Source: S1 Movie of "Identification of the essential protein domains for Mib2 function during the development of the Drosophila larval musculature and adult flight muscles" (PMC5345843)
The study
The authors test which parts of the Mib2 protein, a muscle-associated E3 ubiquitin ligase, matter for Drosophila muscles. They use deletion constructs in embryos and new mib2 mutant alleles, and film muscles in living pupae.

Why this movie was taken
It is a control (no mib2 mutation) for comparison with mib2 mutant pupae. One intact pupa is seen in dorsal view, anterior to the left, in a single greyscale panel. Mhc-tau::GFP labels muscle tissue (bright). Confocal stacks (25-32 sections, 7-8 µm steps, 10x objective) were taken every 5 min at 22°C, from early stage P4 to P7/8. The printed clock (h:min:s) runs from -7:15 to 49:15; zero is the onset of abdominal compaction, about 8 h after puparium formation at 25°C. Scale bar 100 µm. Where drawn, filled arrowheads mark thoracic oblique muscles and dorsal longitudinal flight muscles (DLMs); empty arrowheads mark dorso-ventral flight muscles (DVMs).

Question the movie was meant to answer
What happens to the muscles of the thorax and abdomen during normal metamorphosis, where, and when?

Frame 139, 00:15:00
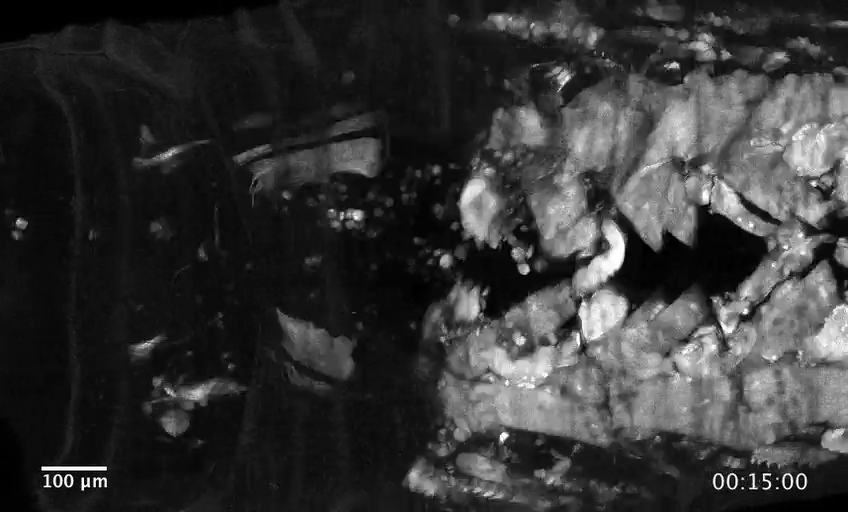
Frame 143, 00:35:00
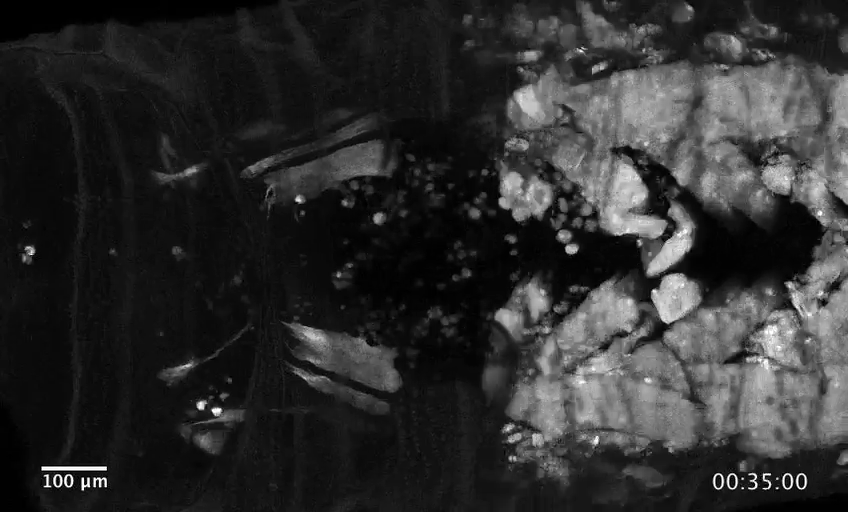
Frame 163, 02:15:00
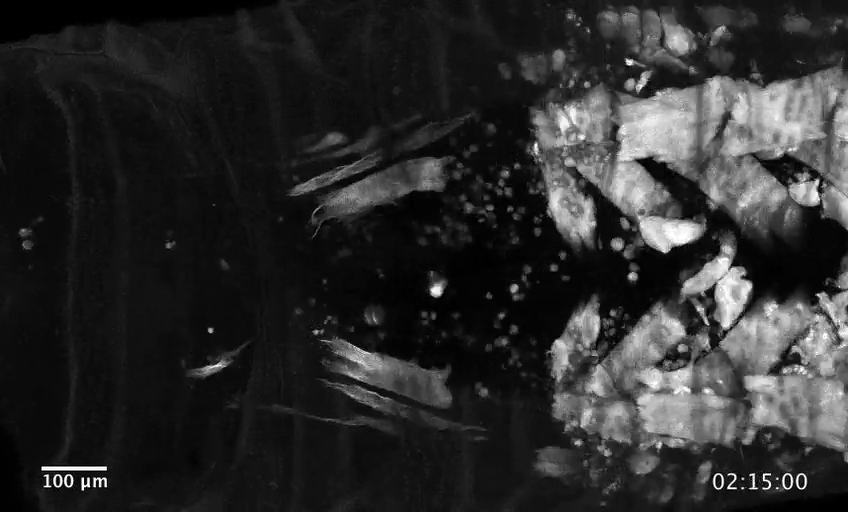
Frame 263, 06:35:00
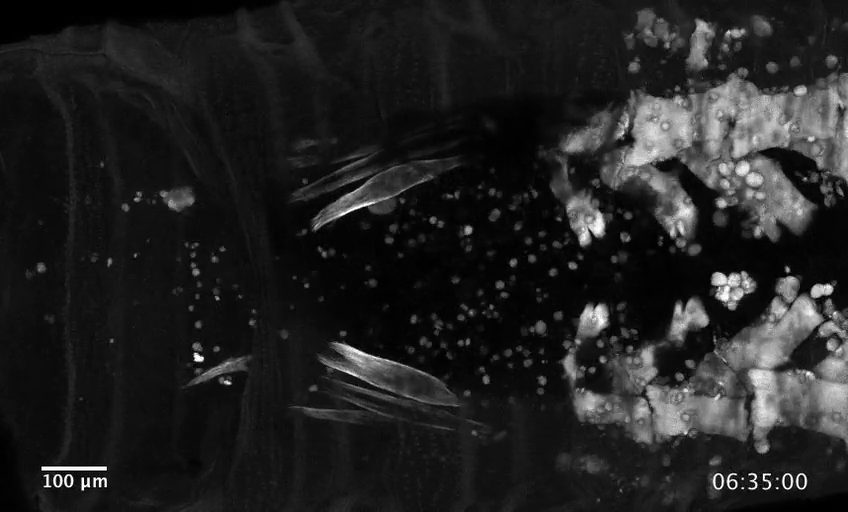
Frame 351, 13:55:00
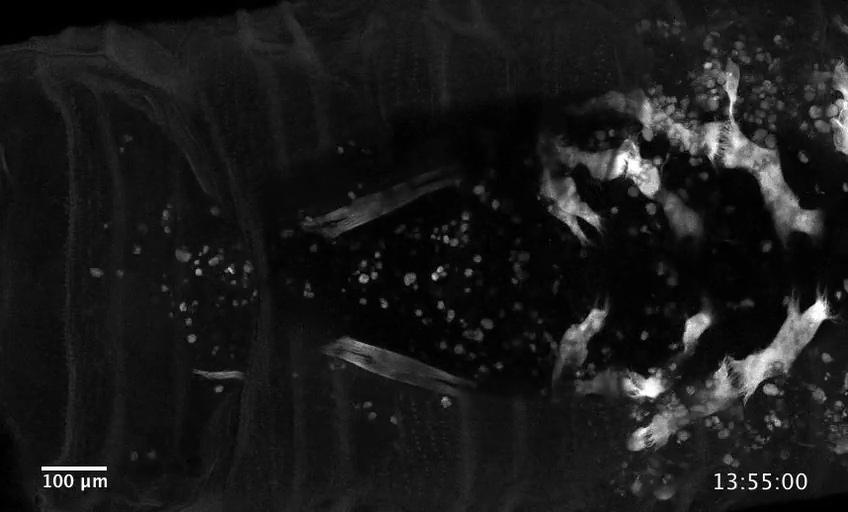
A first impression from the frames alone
Fibres detached for hours and fibres still attached disintegrate within the same few hours, as if detachment and fragmentation have separate triggers. Seen: midline fibres that had detached before compaction stay as smooth lumps until about 5 h. They then become clusters of similar-sized spheres by 06:35. Nearby obliques hollow out from about 05:55, and the still-attached long fibres turn into spheres from about 08:00. Established: histolysis is hormone-controlled, and haemocytes engulf muscle fragments. Inference: letting go of the attachment does not itself start fragmentation. A later body-wide signal, such as an ecdysone response or haemocyte activation, may permit it in both fibre classes. The similar sphere sizes suggest a regular packaging unit, perhaps one per nucleus or per engulfing haemocyte.

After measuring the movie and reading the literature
Larval muscle breakdown follows a known two-wave schedule
In a fly pupa, some inner back muscles come loose early and turn into balls one by one over several hours, neighbouring anchored muscles break up later and a third set survives, an order already described for named muscle groups.

The cause was not tested: this movie has no blood-cell, nuclear or hormone reporter, and fibres cannot be followed through head eversion, so the delay from letting go to breaking up is unknown.

Larval muscles of the fly are dismantled at metamorphosis. The reader noticed that loose and still-anchored fibres seemed to crumble within the same few hours. Part of this is plainly there. Dorsal fibres curl and come loose from about three hours before compaction, and some remain smooth lumps for hours. The largest is smooth at 05:45 and a cluster of balls by 06:30. The long fibres, still in line, become packed balls at about 08:00-10:35, with texture in the upper fibre roughly doubling. The lower fibre changes less, and the lump's texture score is noisy, so its timing rests mainly on the images.

The shared start is weaker. Of about five lumps followed in this one pupa, two had broken before 04:10 and three after 05:00. Thoracic balls exist at -3:05. In four of four other movies dorsal balls are present by about 1-4 h and the long fibres follow; texture supports this order in two, is unclear in one and uninformative in one. The late smooth lumps were not clearly repeated in any. The obliques thin and survive, as the paper says; their round hollows may be fat-body cells.

A published schedule covers most of this. With the same marker, PMC4855724 describes external oblique muscles near the midline deforming before head eversion and breaking into sarcolytes, more lateral ones breaking usually at +5 to +10 h, and internal obliques surviving. Ecdysone receptor and apoptosis drive this loss, and haemocytes package muscle into sarcolytes. I infer the muscle identities from position.

Descriptively, loosening and break-up are separable: lumps are loose for hours first, and anchored fibres break too. Known perturbations also separate them. A new late body-wide trigger is not supported. A regular ball size is not shown: quartiles in attached fibres span about 14-22 um and free thoracic balls are about 11-14 um.

What is left is the timing of individual loose lumps, from about five lumps in one pupa and not repeated clearly elsewhere. Figure 7 shows unlabelled midline lumps at 3 h without discussing them. I score it as known biology with a small loose end.

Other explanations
1. One new body-wide permissive signal at about 5-6 h (about 7%). For: 3 of 5 lumps and the attached fibres change after 5 h. Against: 2 of 5 lumps break before 04:10, thoracic spheres exist at -3:05, 4 of 4 other movies show dorsal spheres by about 1-4 h, and obliques survive. An earlier ecdysone cue remains compatible and is established.

2. Local haemocyte access sets when each remnant breaks (about 40%, as a mechanism inside the best explanation). For: spheres appear on fibre surfaces first; lumps break at different times. Against: no haemocyte label; lump size against time was not measured.

3. Fixed delay after detachment (about 10%). A spread of about 3 h among 5 lumps argues against one common delay, but detachment times are unknown, so it is not excluded.

4. One sphere per nucleus (about 5%). Sizes vary, and only occasional sarcolytes contain nuclei in PMC4855724. Untested here.

5. Artefact (under 3% for the main change). Frozen frames lie outside the interval. The round 'hollows' in obliques may be fat-body cells pressing on or hiding the muscle; this is inferred from size and outline.

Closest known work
PMC4855724 (opened) is nearest. Same: marker, dorsal abdomen, scored imaging at 22 C, DEOM1 before and DEOM2 +5 to +10 h after head eversion, sarcolytes, persistent DIOMs. It also shows detachment without sarcolytes: AMPK-alpha RNAi makes DIOMs detach and round into spheroids that are destroyed without sarcolytes; with TOR-TED, DEOM1s persist through head eversion and break up later. Left as new: only the per-lump timing of smooth loose remnants, from about 5 lumps in one pupa.

PMC6030163 (opened): fixed-tissue DEOM timing, ecdysone receptor, caspase, Thin/DIAP1.

PMC12393715 (opened): haemocytes make and carry sarcolytes, fat-body cells emerge among them; later stages.

PMC3863427 (abstract only): ecdysone activates haemocyte motility.

Zirin et al., the primary work on ecdysone and DEOM apoptosis, was seen only as cited in PMC6030163; the search did not return it.

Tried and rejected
Blob counts in fixed boxes for midline onset: no step, and smooth muscle is marked too. Sphere size in detached clusters: 1-4 objects, too few. Delay from detachment to fragmentation per fibre: not measurable. Granularity in other movies: order supported in S2 and S4, unclear in S3, uninformative in S5. 'Smallest lump first': dropped, sizes not measured. Frozen frames as cause: rejected. Search for detachment through matrix proteases or haemocytes: no match.

